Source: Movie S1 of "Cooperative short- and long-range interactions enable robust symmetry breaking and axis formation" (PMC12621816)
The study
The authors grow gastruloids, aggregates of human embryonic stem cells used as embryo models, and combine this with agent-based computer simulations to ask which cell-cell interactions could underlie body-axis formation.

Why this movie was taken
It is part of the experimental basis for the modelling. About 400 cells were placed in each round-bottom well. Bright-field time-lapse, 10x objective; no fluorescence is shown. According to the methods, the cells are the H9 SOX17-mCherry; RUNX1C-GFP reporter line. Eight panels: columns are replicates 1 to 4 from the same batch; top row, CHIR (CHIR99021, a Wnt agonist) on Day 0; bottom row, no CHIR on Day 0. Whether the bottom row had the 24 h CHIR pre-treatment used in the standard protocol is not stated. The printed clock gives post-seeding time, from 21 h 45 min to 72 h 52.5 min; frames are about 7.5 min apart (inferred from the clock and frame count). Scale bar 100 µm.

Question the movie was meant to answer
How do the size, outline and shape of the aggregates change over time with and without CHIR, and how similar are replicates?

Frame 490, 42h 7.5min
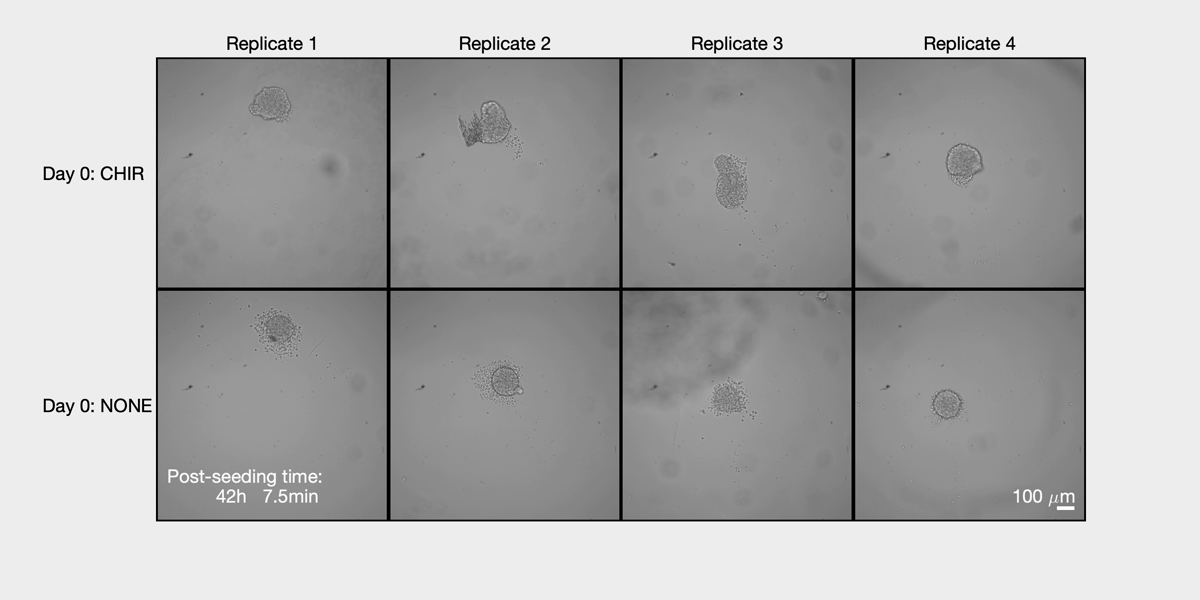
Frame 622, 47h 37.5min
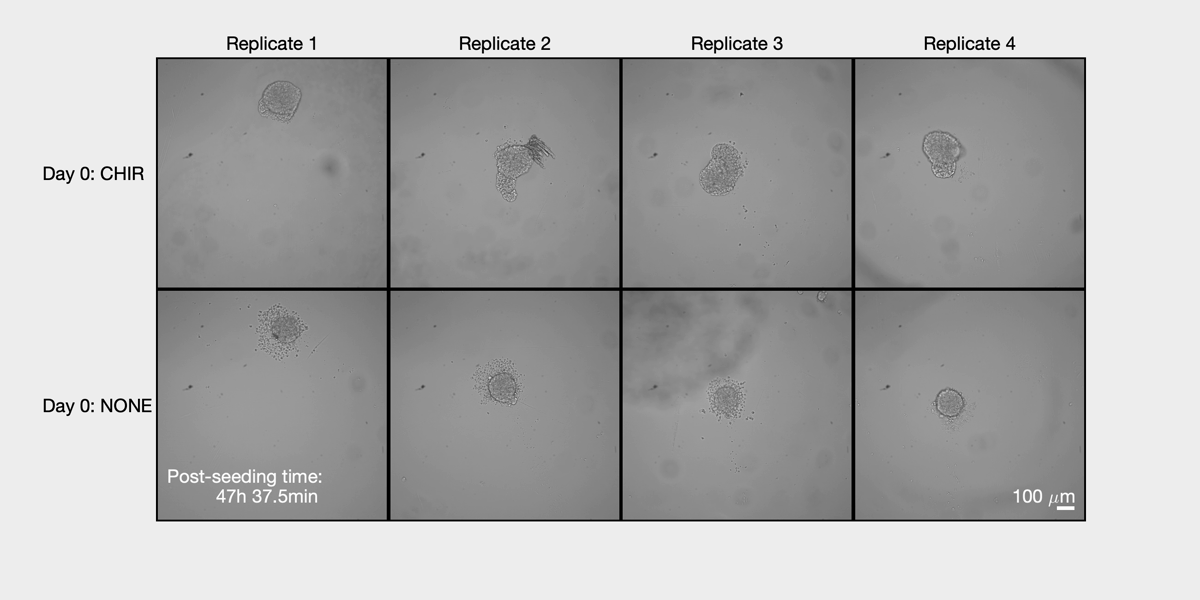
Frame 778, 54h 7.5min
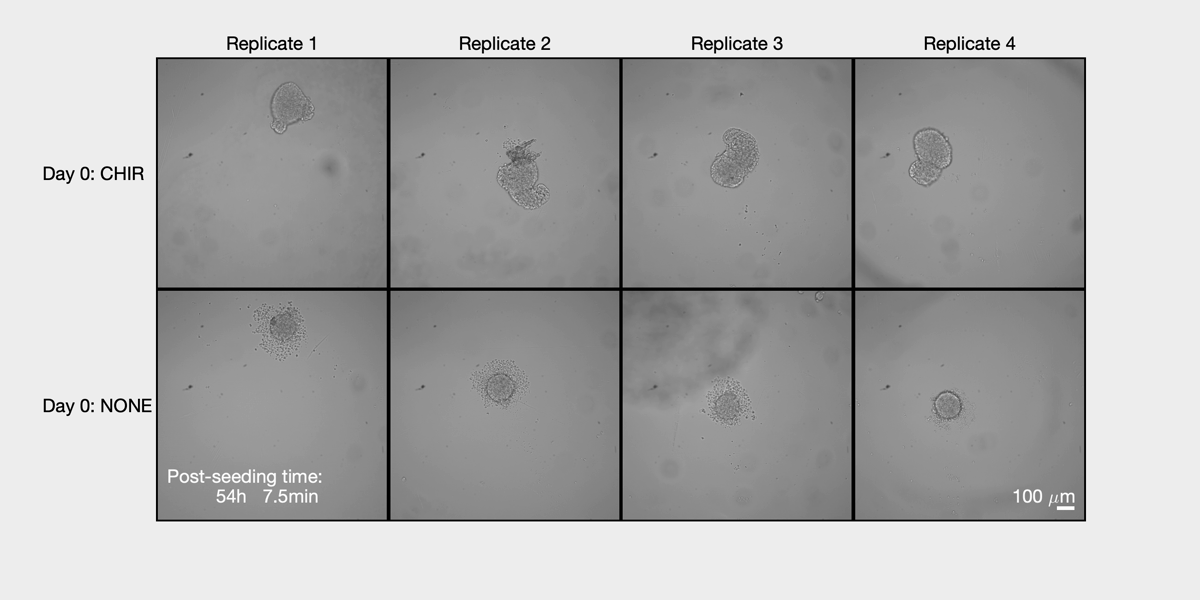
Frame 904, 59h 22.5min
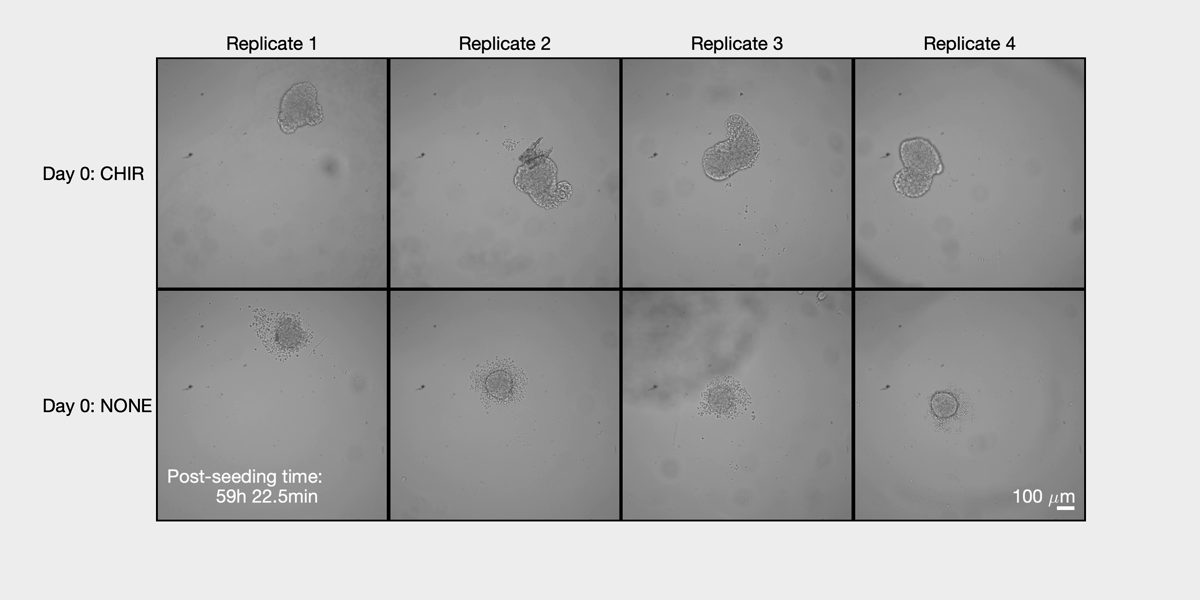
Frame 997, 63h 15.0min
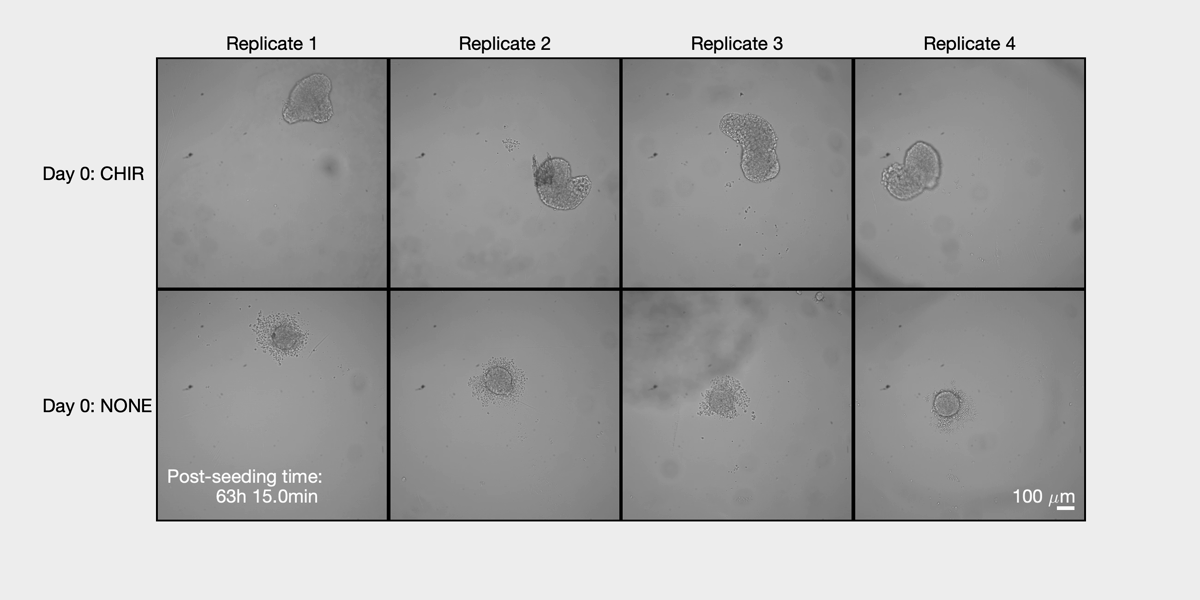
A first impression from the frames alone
Every treated aggregate keeps a fine-grained part and a cobbled part without visible mixing. Seen in frames: all four treated aggregates pair a smooth-rimmed, finer part with at least one coarse, cobbled part, although lobe number and geometry differ. The pairing survives hours of turning and bending. Established knowledge: tissues with different adhesion or surface tension can sort and stay separate, and Wnt activity can alter cadherins. Inference: the replicates may share a two-tissue composition while outline is variable, so texture could be a better readout of reproducibility than shape. Thin lobes also look coarser in bright field.

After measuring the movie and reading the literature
Treated aggregates carry one coarser, cobbled end
Late in the film, four of four Wnt-activated human stem-cell aggregates have a coarser-looking end on a finer-looking body, but the coarse zone often does not stop at the visible crease, and the film cannot show whether the parts are different tissues or whether their cells mix.

After a Wnt pulse, human stem-cell aggregates turn from a ball into a lopsided body. The first reader saw a fine body and cobbled lobes in all four treated wells and proposed two unmixed tissues. What speaks against that comes first: nothing here follows cells or marks them, so mixing is untested; the pairing is not in all wells from frame 490; and the cobbles often do not end at the crease.

What is seen. Compared at equal depth and darkness, the main lobe has more local contrast than the body in 15 of 16 hand-chosen well-frames, covering four of four treated wells; the exception is well 4 at frame 775. Larger grain size is not supported: five of seven comparisons go the other way. When the coarsest quarter is sought at any angle, late treated medians are 1.31-1.79 against 1.16 and 1.22 in two untreated wells. The margin is modest: well 1 overlaps, and untreated wells reach 1.5-1.6 at earlier times. From frame 490 only wells 1 and 4 stand out; well 2 follows after about 900 and well 3 after about 1060. Late on, the coarse sector holds its direction better in treated wells.

In wells 3 and 4, from frame 1000, tissue beyond the crease is as fine as the body in five of five well-frames, leaving a cobbled tip. In well 2, and in one bead of well 1, a coarse lobe does sit at a crease.

What is inferred. The best reading is a loosely packed end on a compact body, as ordinary axial regionalisation would give. The paper's stained gastruloids have one end lacking the three markers, though in another cell line. Optics remain a strong rival. Well 1's lobes are finer than small round aggregates, and well 4's are no coarser in three of five frames, so the bodies may simply have become finer as they thickened. A 4-5 um blur cancels most of the difference, and well 4's body is out of focus.

Prior knowledge. The paper prints wells 3 and 4 in Figure 1B and 48 similar gastruloids in Figure S1, many with a pale coarse end, and models two segregating populations. The nearest opened paper, PMC13160121, directly shows WNT-activated human cells separating into a hemisphere and needing N-cadherin to do so. What is left as new is small: a contrast measure, and a crease that parts from the texture boundary in two of four wells. Markers, thickness and photoconversion on the same aggregates would decide it.

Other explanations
(1) Thickness and scattering: about 30% as main cause; certainly contributes. For: R1, and R4 in 3 of 5 frames, have lobes no coarser than small round aggregates, while bodies drop to 0.49-0.89 of them in those two wells, so bodies may have become finer as they thickened; darkness matching shrinks the R1 effect; a 0.7-0.9 px blur (4-5 um) cancels the depth-matched difference in nearly every case, less in the others. Against: the matched ratios above and the R2 lobe (1.86 at 1225).
(2) Focus: about 15% as main cause, mostly R4. For: R4 body halo; blur test. In R3 and in R2 at 1225 outline steepness does not favour the body (R2 13.0 body vs 26.1 lobe; R3 18.5 vs 23.0), so focus is not excluded there. Against: R4 tip and middle of one lobe have similar outline steepness (19.9, 21.1) but different texture.
(3) Two adhesively sorted, unmixed tissues: a stronger form of the best reading, untested. Against a fixed sharp interface: graded R3 tip, fine inner part of R4's lower lobe, spreading R1 bead.
(4) Loose or dying cells re-packed into a bead: R1 has a loose collar at 622 before beads at 775; R3 and R4 lobes arise near debris. Possible for origin only.
(5) R2 crystal: masked from the texture, but may affect R2's shape.

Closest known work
Nearest opened: PMC13160121. Human aggregates in which mixed WNT-activated and wild-type cells separate into hemispheres, with a CDH1-to-CDH2 switch and knockdowns showing N-cadherin is needed for that layout. Same kind of process, directly tested; differs in mixed optogenetic cells and fluorescence. 
PMC12621816 (opened): the source; same movie, marker domains and two-population model; no texture analysis found. PMC9033300 (opened): mouse gastruloids, E-cadherin islands flow to a tip and form a compact region, sorting proposed. PMC11939039 (opened): human gastruloids with GATA6 at one pole, BRA/CDX2 at the other. PMC12485718 (opened): two pre-patterned human populations intercalate, showing such populations can mix. PMC13623378 (abstract only): reproducible tissue organisation with variable finer patterning in gastruloids. PMC10866519 (abstract only): shapes from crawling plus differential adhesion.
Left as new: only the bright-field contrast measurement and, in 2 of 4 wells, the separation of texture boundary from crease.

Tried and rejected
Texture maps without depth correction: dominated by outline and crystal. Coarse/fine band ratio: lobe higher than body in R1 and R4 at 775 only, lower in the other 5 of 7 comparisons, so larger grain size is not supported; 'coarser' means higher contrast. Angle-maximised null: separates late windows only, with untreated values of 1.5-1.6 in earlier windows. First rim code gave empty values, redone. First segmentation gave no output, redone. Untreated wells 1 and 3 not used because shed cells cover the outline; NONE 2 segmentation includes some shed cells. Regions and frames in checks were chosen by eye, and intervals are within-image, not between wells. Literature search for Marangoni-like tissue flows found nothing relevant.

